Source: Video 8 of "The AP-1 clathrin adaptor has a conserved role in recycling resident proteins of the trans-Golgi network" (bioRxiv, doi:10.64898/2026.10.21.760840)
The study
The authors ask where the AP-1 adaptor acts and what it does for transmembrane proteins of the trans-Golgi network, using human RPE-1 cells, knockouts and live imaging.

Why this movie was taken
It tests the cytosolic tail of carboxypeptidase D (CPD). Wild-type RPE-1 cells transiently express luminal SBP-mScarlet (red) fused to the CPD transmembrane domain and tail, either wild-type or mutant (FHRL changed to AHRA and last 18 residues removed, to eliminate AP-1 binding). Cycloheximide blocks new synthesis; biotin releases the construct from the ER. After 10-15 min, red signal outside the Golgi was photobleached; filming began about 20 min after biotin. A Golgi marker was used but only red is visible in the frames supplied. Confocal z-stacks are average projected, one per minute; the clock (min:s) runs to 35:00. The file probably shows two cells in succession, wild-type construct then mutant, with the clock restarting; this order is inferred from the other videos. Scale bar probably 5 µm, as in those videos.

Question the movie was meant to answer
How does the Golgi pool of each CPD construct behave over time, and does the tail mutation make a difference?

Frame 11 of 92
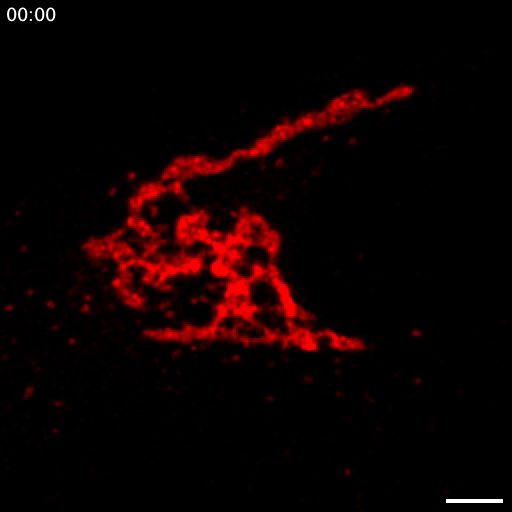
The Golgi of this RPE-1 cell is loaded with a synchronized wave of CPD reporter. Before biotin, the SBP tag kept the reporter hooked in the ER; biotin freed it to move through the Golgi cisternae toward the trans-Golgi network (TGN). There, adaptors read cytosolic tails and help pack membrane proteins into carriers. From other work, CPD is a mainly TGN-resident protein that cycles through the cell surface and endosomes, and AP-1 with clathrin recognises its tail; whether AP-1 carries cargo from or to the Golgi has been disputed (PMC11194673). The tail could therefore hold CPD in the Golgi, by recycling it between cisternae or returning it from endosomes, or speed its exit. Comparing wild-type and mutant tails probes this, and cycloheximide means no new reporter is made to refill the pool.

The opening title card names this as the wild-type construct in a wild-type cell. About 20 min after biotin, most visible mScarlet lies in a continuous, branched Golgi ribbon, with one long arm probably following the nuclear edge. No ER network stands out, consistent with efficient release and with bleaching outside the Golgi. The few faint peripheral puncta may be carriers that left after the bleach, or incompletely bleached structures. With red alone, cis-Golgi and TGN cannot be separated, and one time point does not show whether the pool is stable or draining.

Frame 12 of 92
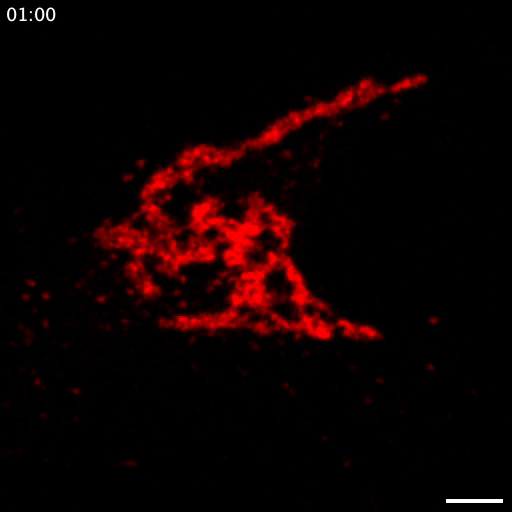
The Golgi keeps its load of CPD reporter over this minute: the ribbon has the same arms, loops and gaps, no part visibly empties, and its summed signal is unchanged within about 1%. It looks slightly grainier, which is probably a small change in focus. If reporter is leaving, the loss is small compared with the pool, or balanced by return.

The ribbon and several outlying puncta shift together by about 1.5 µm, so the cell or stage moved rather than the Golgi reorganising. Those puncta, including a pair beside the long arm and two on the far side of the cell, seem to keep their places relative to the Golgi. Post-Golgi carriers on microtubules often travel around 1 µm per second, so these are more probably slow or tethered endosomes, or incompletely bleached structures. Other faint puncta cannot be matched between frames and may be mobile carriers, but one-minute sampling hides their direction.

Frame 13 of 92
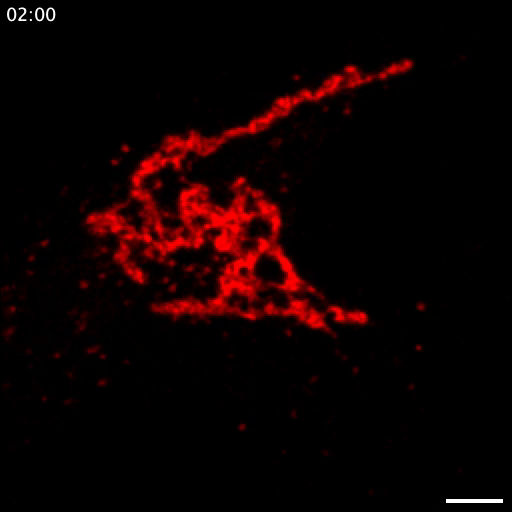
The Golgi still holds its CPD reporter two minutes into filming: every main arm of the ribbon stays loaded and its summed signal has not changed. Ribbon strands look thinner and the gaps clearer, notably the opening near the nuclear side. Golgi membranes do remodel over a minute, but a small focus change could sharpen them as well.

Outside the ribbon, the reporter-bearing membranes behave differently from one another. The pair beside the long arm again moves with the Golgi as the whole structure drifts about 1.5 µm, which supports slow or tethered compartments. Many peripheral puncta cannot be matched after allowing for that drift, and one below the Golgi has no clear predecessor, so some are probably mobile carriers or endosomes. A faint, beaded thread trails from the lower arm and might be an exit tubule, but no detachment is seen. Any net export so far is small beside the retained pool.

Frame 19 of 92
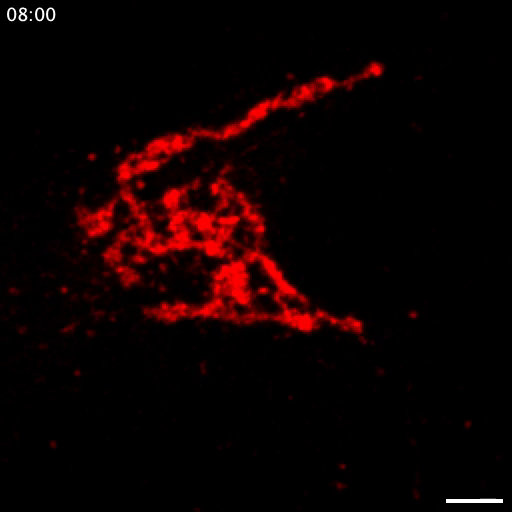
The Golgi remodels its ribbon over these six minutes while keeping its CPD reporter. Near the nuclear side, the looped membranes draw together into a dense patch from about 04:00 to 06:00, as their link to the central ribbon thins and a gap opens. The hooked lateral arm shortens into a clump, and by 08:00 the long arm ends in a bulb on a narrow neck. Cisternal stacks joined by tubules can slide, fuse and separate along microtubules, so this is probably redistribution within the Golgi, although overlap in the projection could exaggerate the patch.

Some strands look sparser, but the ribbon's summed signal stays within a few per cent of its start, so membranes have been rearranged rather than emptied. The peripheral puncta do not accumulate either; the brighter ones become somewhat fewer, giving no sign of a large wave of export. Carriers that fuse quickly with the plasma membrane could dilute their cargo below detection. The retained pool fits tail-dependent retention or retrieval, but only the mutant can test that. One punctum across from the lower arm persists throughout, again suggesting a slow or tethered endosome.

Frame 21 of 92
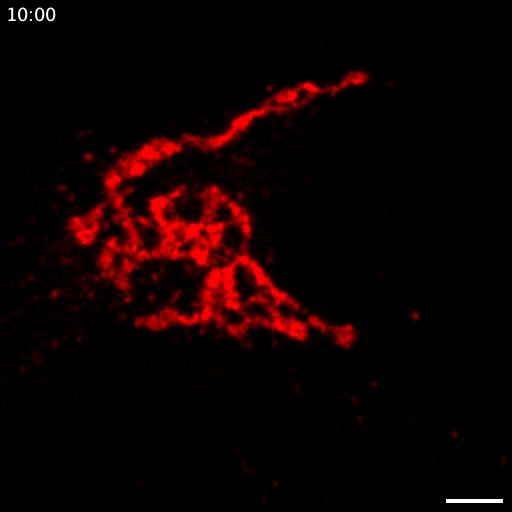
The Golgi loosens the dense patch it had gathered near the nuclear side, while still holding most of its CPD reporter. The patch, nearly solid at 08:00, is hollow by 09:00 and split into two roughly parallel strands by 10:00. Below it, the straight lower strand becomes a row of small loops. Such rapid reversal suggests that the earlier gathering was not a lasting merger; cisternae and connecting tubules probably slid apart, though a change in overlap or focus could contribute. The lower arm now ends in a larger bulb on a thin neck, but it has not detached.

No ribbon region empties and peripheral puncta do not build up, so retention or return still appears to balance most export. The punctum across from the lower arm dims and sits about 1.5 µm closer at 09:00, then appears back near its starting place. It may be a locally mobile endosome or a succession of carriers, weakening my earlier view that it is tethered.

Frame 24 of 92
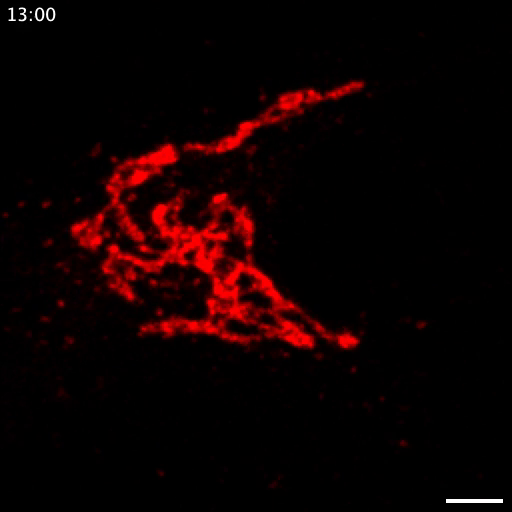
The Golgi keeps its CPD reporter while its ribbon connections are remade. The base of the long arm narrows to a faint bridge by 12:00, and by 13:00 a small gap separates it from a blunt, dense end of the neighbouring membrane. The connecting tubule has probably stretched or severed, but a very thin link holding little reporter, or lying out of focus, could look the same. Links can also return: the neck of the lower arm looks broken at 12:00 but is continuous with its bulb at 13:00. The two parallel strands near the nuclear side become a cross-linked mesh.

Strands look finer and some openings larger, yet the ribbon's summed signal at 13:00 is no lower than at the start, so the finer look reflects rearranged membrane and not drained cargo. Peripheral puncta still show no clear build-up. The punctum across from the lower arm is present at every minute and largely keeps its place as the Golgi drifts, which again favours one slow endosome over successive carriers.

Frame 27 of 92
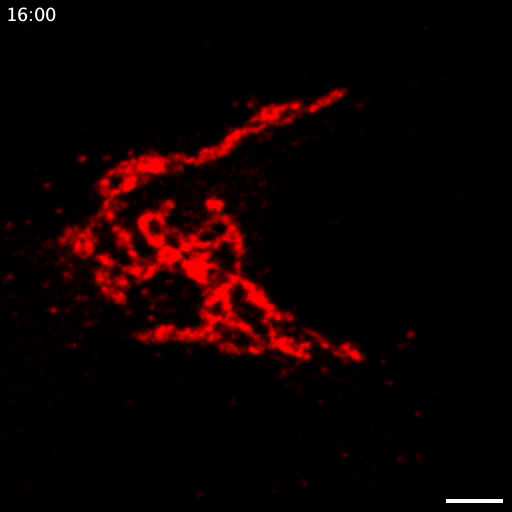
The Golgi reconnects one part of its ribbon while loosening others, with most of the CPD reporter still inside. The base of the long arm, apparently parted at 13:00, is bridged faintly at 14:00 and clearly by 15:00. The gap I read as a probable break was therefore brief: either the tubule refused, or a thin link always persisted below detection. Near the centre, a hooked membrane curls into a ring by 16:00, and the neighbouring mesh gathers into two dense nodes. The strand from there to the lateral clump becomes beaded, and the lower arm's end stretches away from the main ribbon on a thin, patchy neck. Tubule fusion and pulling by microtubule motors could explain this, though neither is labelled.

A few more faint puncta lie below the Golgi, but they are sparse and vary each minute, so net export still looks small beside the pool. The punctum across from the lower arm keeps following the Golgi's drift, as expected for a slow endosome.

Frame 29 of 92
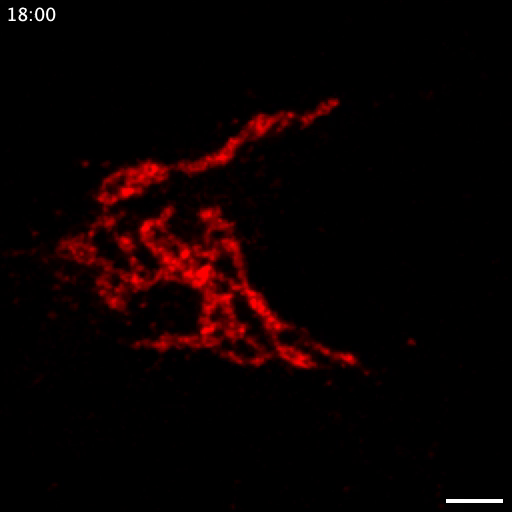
The Golgi loses some of the compactness it had just gained, while the CPD signal weakens along nearly the whole ribbon. By 17:00 the central ring has begun to open and one of the two dense nodes has loosened into mesh; by 18:00 the ring is a hook running into a grainy central strand, and the second node has shrunk. The ring was therefore probably a passing arrangement of tubules. The lower arm's patchy neck fills in, while the link from the long-arm side to the lateral membranes thins.

The dimming, mostly in the last minute, lowers ribbon and peripheral puncta by the same share, roughly a quarter, and leaves the fine strands as well resolved as before. Export should drain the ribbon while sparing or brightening the structures that receive its cargo, so a brief fall in collected light is more likely than lost reporter. A faint thread reaches outward from the lateral clump at 18:00, perhaps a tubule or carrier track, but no detachment is visible. The shape of the pool persists.

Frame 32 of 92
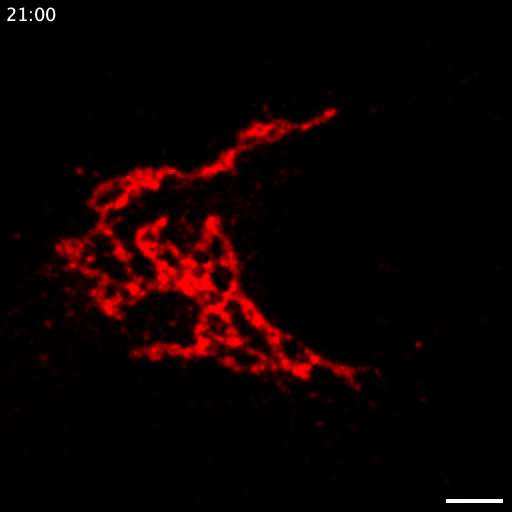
The Golgi still holds a strong pool of CPD reporter, so the broad dimming at 18:00 was not lasting loss: the ribbon is faintest at 19:00, about a third below its level at 16:00, but has recovered to within a tenth of that level by 21:00. With synthesis blocked, and with puncta dimming and recovering in step with the ribbon, this more probably reflects how much light was collected than refilling with cargo.

The ribbon also restores connections. The thinned link between the long-arm side and lateral membranes is continuous by 20:00. The nuclear-side strand looks parted from the lower arm at 19:00 but joins it again by 20:00, then frames clear openings in the central mesh. Tubules may have refused, or thin links may have become detectable. The lower arm ends in a fork by 21:00, perhaps from tubule pulling, but nothing is seen detaching.

Scattered puncta become easier to see at 20:00 and 21:00, as the ribbon does, so they do not by themselves show increased export.

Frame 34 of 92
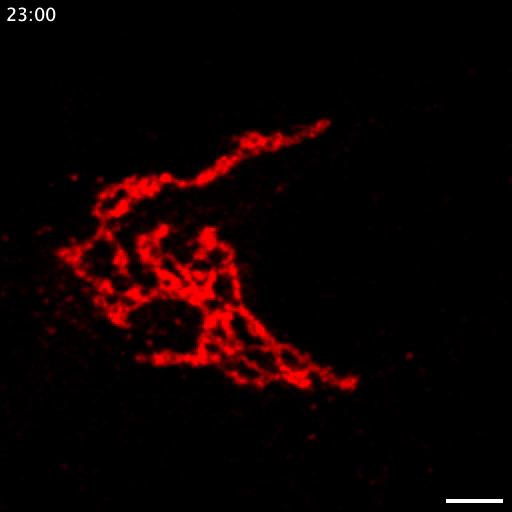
The Golgi keeps its CPD reporter through 23:00, with the ribbon back to within a few per cent of its level at 16:00, which confirms that the dimming around 19:00 was not lost cargo. The forked end of the lower arm is gone by 22:00, replaced by a blunt bulb that persists. Its fine prongs probably retracted, as tubules do when motor pulling fails, though they could have broken off as carriers between frames. Likewise, the thin tip of the long arm has thickened by 23:00. In the centre, membranes rearrange into small loops, and the link to the lateral membranes turns patchy at 22:00 but is whole a minute later.

More faint puncta scatter beyond the lateral clump at 22:00 and 23:00. They could be carriers leaving or endosomes returning cargo, but they carry little reporter beside the ribbon. The punctum across from the lower arm and one below it both follow the Golgi's roughly 1 µm drift, as slow endosomes would.

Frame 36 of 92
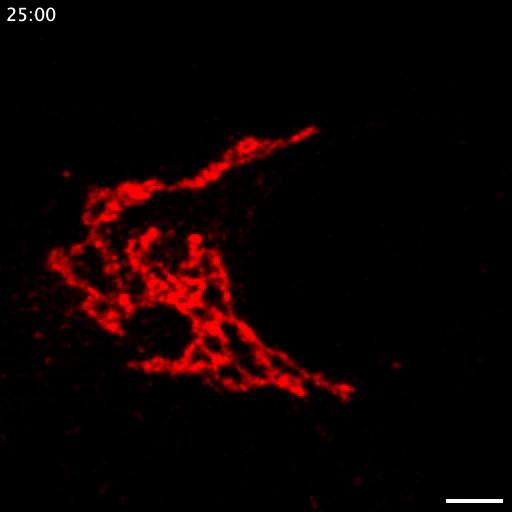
The Golgi keeps its CPD reporter through 25:00 while opening up its membrane network. The dense column bordering the large central clearing grows grainy at 24:00, then resolves by 25:00 into struts around distinct openings. The inner strand on the lateral side becomes beaded, and its bridge to the central mesh fades to a faint, patchy link. Stretching of the connecting tubules probably explains this, though earlier links weakened like this and came back. The long arm's tip thins into a narrow rod, while the lower arm's bulb becomes slightly forked again without visible detachment.

The ribbon stays bright as these links change, and the puncta beyond the lateral clump thin out rather than accumulate, so retention or return still appears to dominate. The punctum across from the lower arm again moves with the Golgi. The one below it, which I likened to a slow endosome, cannot be matched after 23:00, so it may have been a mobile carrier or have left focus.

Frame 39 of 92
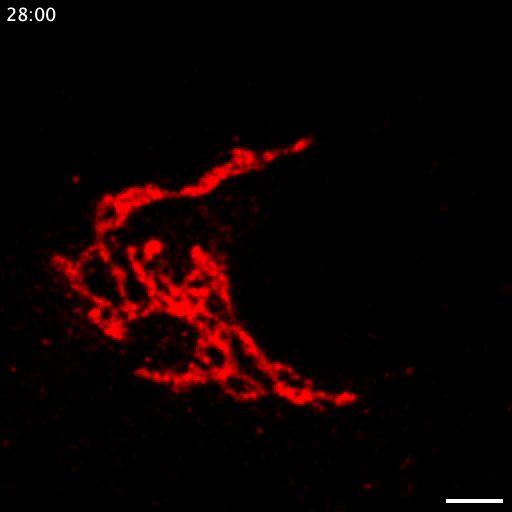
The Golgi repairs its lateral connections while a small membrane domain rounds up near the centre, and it still holds most of its CPD reporter through 28:00. The beaded inner strand on the lateral side becomes continuous by 27:00, and its bridge to the central mesh returns by 26:00, though patchy again at 28:00. The weakening at 25:00 was therefore another reversible change. Meanwhile, the short branch beside the central strands loses its visible stem by 27:00 and is a compact ball by 28:00. It is probably a cisternal fragment whose tubule narrowed or severed. It has not moved away, and it is much larger than the faint puncta, so calling it an export carrier would be premature.

The lower arm's fork again resolves into a blunt end, favouring retraction over repeated release. A few faint puncta appear in the large clearing and below the Golgi, but they carry little reporter, so net loss still looks small.

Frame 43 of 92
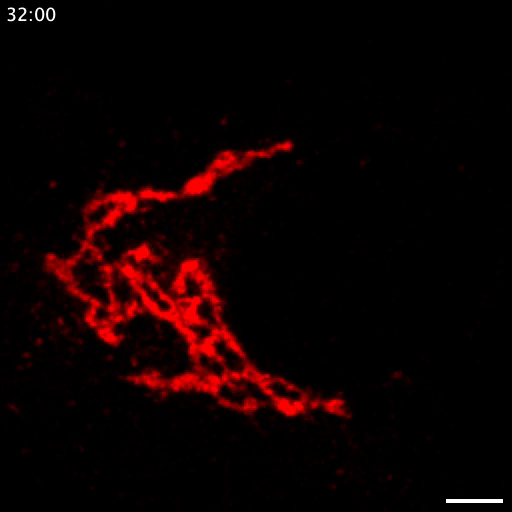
The Golgi reclaims the membrane domain that had rounded up near its centre, while keeping most of its CPD reporter through 32:00. The compact ball stands apart as an oval at 30:00, shows a short link to the neighbouring strand at 31:00, and by 32:00 has become an irregular patch joined to that strand's tip. This supports a cisternal fragment rather than a departing carrier: its tubule either refused or had persisted too thinly to see.

Nearby, the blunt end of the nuclear-side strand bends into a hairpin by 30:00 and then frames a closed loop, while the dense central mesh draws out into narrow, parallel strands. The long arm gathers membrane into a swelling midway along its length. The lower arm's end frays again without visible release.

A few more faint puncta scatter beyond the lateral clump, but they hold little reporter and could be outgoing or returning. Retention or retrieval still appears to dominate over net export.

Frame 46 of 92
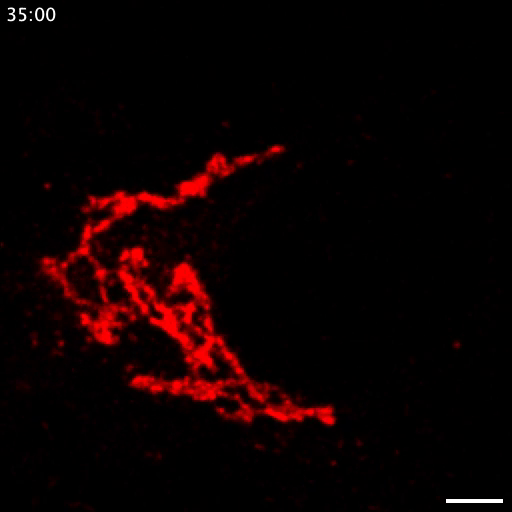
The Golgi ends this 35-minute recording still loaded with CPD reporter, about 55 minutes after biotin: the ribbon's summed signal is only about 6% below its start, while its membranes kept rearranging. Because synthesis is blocked, the pool probably lasts through retention, retrieval or both. Only about 4-7% of the ribbon is bright enough to be clipped on the display, so hidden loss should be limited. The small decline also means filming itself bleached little. Bright peripheral puncta are fewer than at the start, the opposite of an accumulating export route. The mutant tail must show whether AP-1 binding matters.

The loop near the long arm's base loses its lateral wall by 35:00, while the nuclear-side hairpin's apex fills into a dense cap, probably as cisternae and tubules slide together. At 34:00 a faint thread several micrometres long slants below the lower strand and is gone a minute later; it could be an exit tubule or a moving carrier's track.

The punctum across from the lower arm disappears from its place by 33:00, and one sits about 6 µm farther out and stays there. If it is the same endosome, it moved abruptly, so it was not permanently tethered; replacement by another is equally possible.

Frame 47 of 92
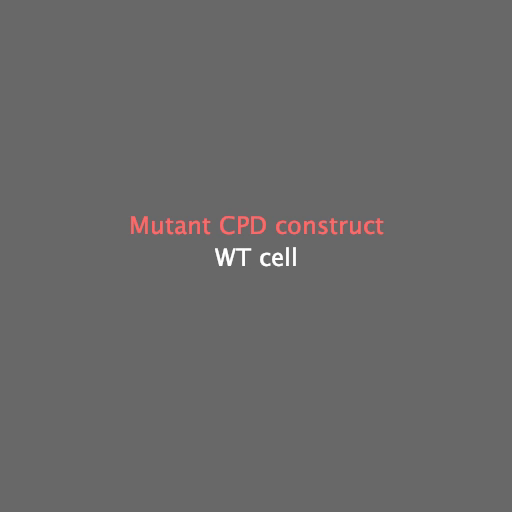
No cell is visible here: a title card announces the mutant CPD construct in a wild-type cell, so this is a switch of experiment and not a loss of reporter from the Golgi. With the opening card naming the wild-type construct, it settles the order: the cell just followed carried the wild-type tail.

The next cell should still have working AP-1, while its reporter carries a tail altered to prevent AP-1 binding. Any difference would therefore point to the cargo's own sorting signals, without the wider disturbance of Golgi and endosomes that removing AP-1 can cause. If AP-1 retains or retrieves CPD, the mutant pool should drain faster, perhaps with more peripheral carriers; if AP-1 mainly drives export, it should persist at least as long. Losing 18 residues could also remove binding sites for other adaptors, and one cell per construct cannot show how much cells vary.

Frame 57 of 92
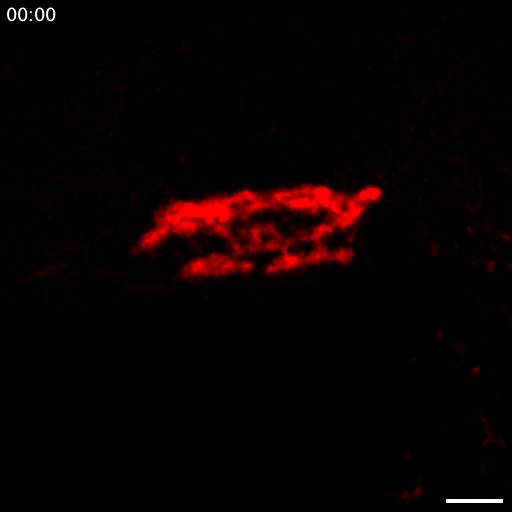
The mutant CPD reporter has left the ER and loaded this cell's Golgi, so the altered tail does not stop folding, ER exit or arrival here. The reporter fills an elongated ribbon roughly 20 µm long, with thick strands along its two long sides joined by a finer mesh, and no ER network stands out. Both constructs therefore start as a concentrated Golgi pool, as expected if AP-1 acts later, around the TGN. Expression varies between transfected cells, so this pool is best judged against its own later state.

Faint puncta and a short branched thread lie well away from the ribbon, mostly on one side. These could be carriers or endosomes holding mutant reporter that escaped after the bleach, incompletely bleached structures, or part of a neighbouring cell. They alone do not show faster export; that requires the ribbon to lose reporter over the coming minutes.

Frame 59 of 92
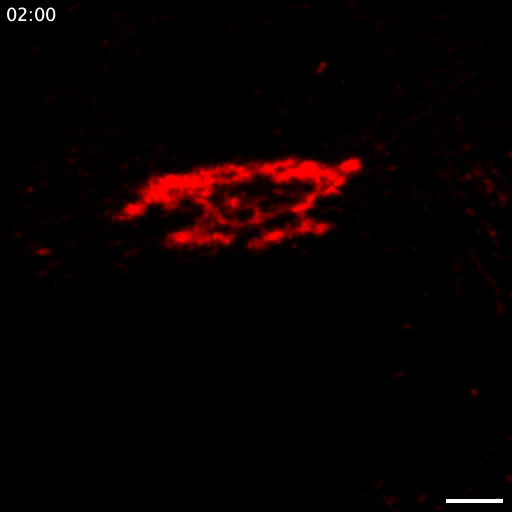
The mutant CPD reporter is still mostly in the Golgi after two minutes, but the membranes outside it are changing fast. The dense long-side strand keeps most of its load, though its middle stretch is thinner by 01:00 and has not filled in by 02:00. The opposite strand and central mesh also look thinner at 02:00, which could be early export, finer focus or both. The small central ring uncurls into a hook by 01:00 and then a bright spot beside a fine strand, so this Golgi also remodels its membranes within minutes.

Few peripheral puncta can be matched even after allowing for the ribbon's roughly 3 µm drift. A rod about 1 µm long appears well away from the ribbon, over the nucleus, at 02:00, and a faint thread and more puncta lie on the flank that already held most of them. These are probably mobile tubular carriers or endosomes, but none is seen leaving the ribbon. The ribbon has dimmed by only a few per cent, so faster export than with the wild-type tail is not yet shown.

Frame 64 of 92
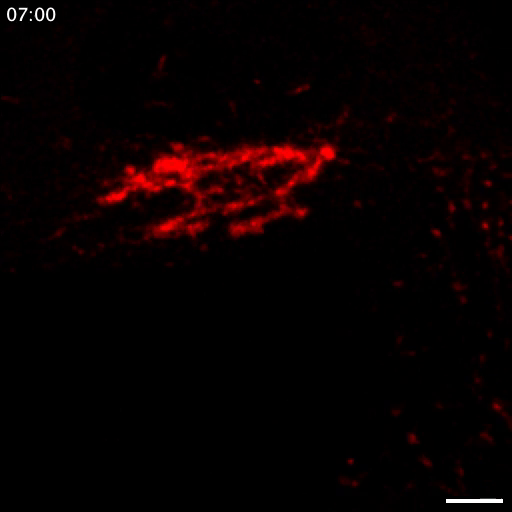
The mutant CPD reporter is leaving the Golgi faster than it returns. The ribbon loses about a fifth of its signal between 02:00 and 07:00, while the signal outside it more than doubles; the decline is already under way by 04:00, though the brightest membranes are clipped early on and hide some of it. The dense long-side strand stays thick and nearly continuous to 04:00, then breaks into thinner, grainier strands, and by 07:00 only a node and the tip look heavily loaded. Puncta multiply along the far flank, and short rods lie over the nucleus by 07:00.

The amount lost from the ribbon is about the amount gained elsewhere, so the total stays level. Focus loss or photobleaching would dim both, so this is transfer of cargo. Material outside the Golgi was bleached and synthesis is blocked, so these membranes most likely carry cargo from the ribbon, unless some belong to a neighbouring cell.

Thin threads near the ribbon at 03:00 and streaks off one end at 05:00 resemble tubular carriers on microtubules, but no scission is seen. The wild-type pool showed no such build-up by this time, which fits AP-1 retaining or retrieving CPD through its tail.

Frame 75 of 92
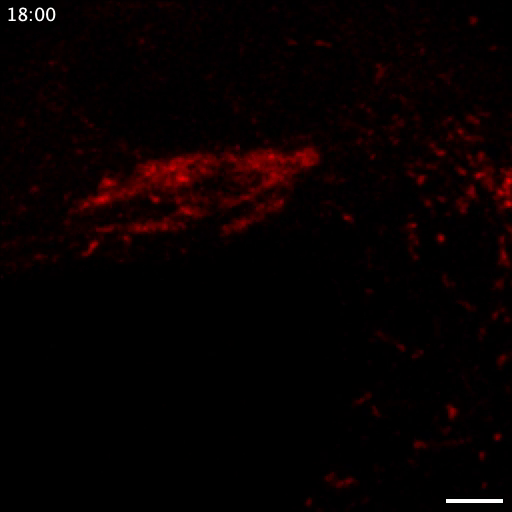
The Golgi is steadily draining its mutant CPD reporter while keeping its architecture. From 07:00 to 18:00 the ribbon loses a bit under half of what it still held, about 5% per minute, along its whole length: the heavily loaded node and tip fade into an evenly grainy band, yet both long sides and the short inner strand remain recognisable. Cargo is therefore leaving a standing Golgi, rather than the Golgi breaking up.

Reporter builds up outside the ribbon in two forms. Puncta and short rods crowd the far flank, especially after 12:00, probably including endosomes that receive cargo and fail to return it. A faint, diffuse haze also spreads over the cell's whole footprint, even across the nucleus, which was nearly dark at the start, and stops at the cell edge. Delivery to the plasma membrane above and below the nucleus would look like this, though no surface marker confirms it. The field as a whole loses under a tenth of its signal, far less than the ribbon, so bleaching cannot account for the drain.

At 16:00 a thread several micrometres long with a bright tip extends away from near the ribbon's end, as a tubular carrier on a microtubule might, but its detachment is not seen.

The contrast with the wild-type pool strengthens the case for tail-dependent retention or retrieval by AP-1, although other adaptors could also have lost their binding sites.

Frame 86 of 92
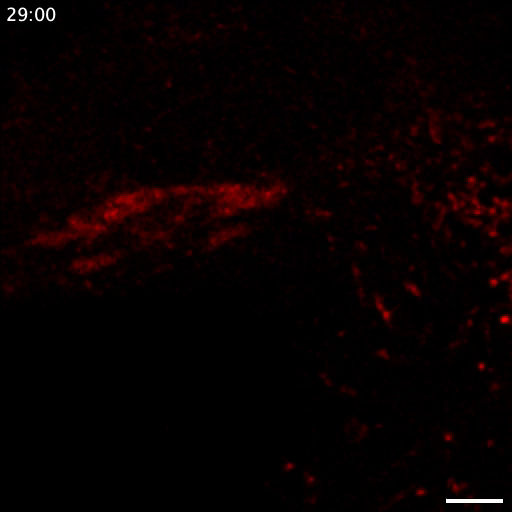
The Golgi goes on losing its mutant CPD reporter through 29:00 at nearly the same fractional rate: over these eleven minutes the ribbon gives up a bit under half of its remaining signal, as it did over the previous eleven. The fading looks gentler only because the pool is shrinking and synthesis cannot refill it. A roughly constant half-time, near 13 min, is what simple first-order exit without effective return would give. The main long side stays continuous, while the opposite strand is reduced from roughly 10 µm to a faint segment of about 4 µm and the mesh between them thins. Those membranes have probably emptied rather than detached, though separation of a link cannot be excluded.

Reporter outside the ribbon still rises, by about a fifth, more slowly than before, as expected with less cargo leaving; degradation, exit from the field and slight bleaching may also contribute. Several puncta outshine most of the ribbon by 29:00, a reversal of the starting distribution that uniform bleaching would not produce. A thread at 21:00 and a beaded track at 24:00 run from the ribbon's end toward the crowded flank, and the track is gone a minute later. They may mark carriers following microtubules, linking that flank more closely to this Golgi.

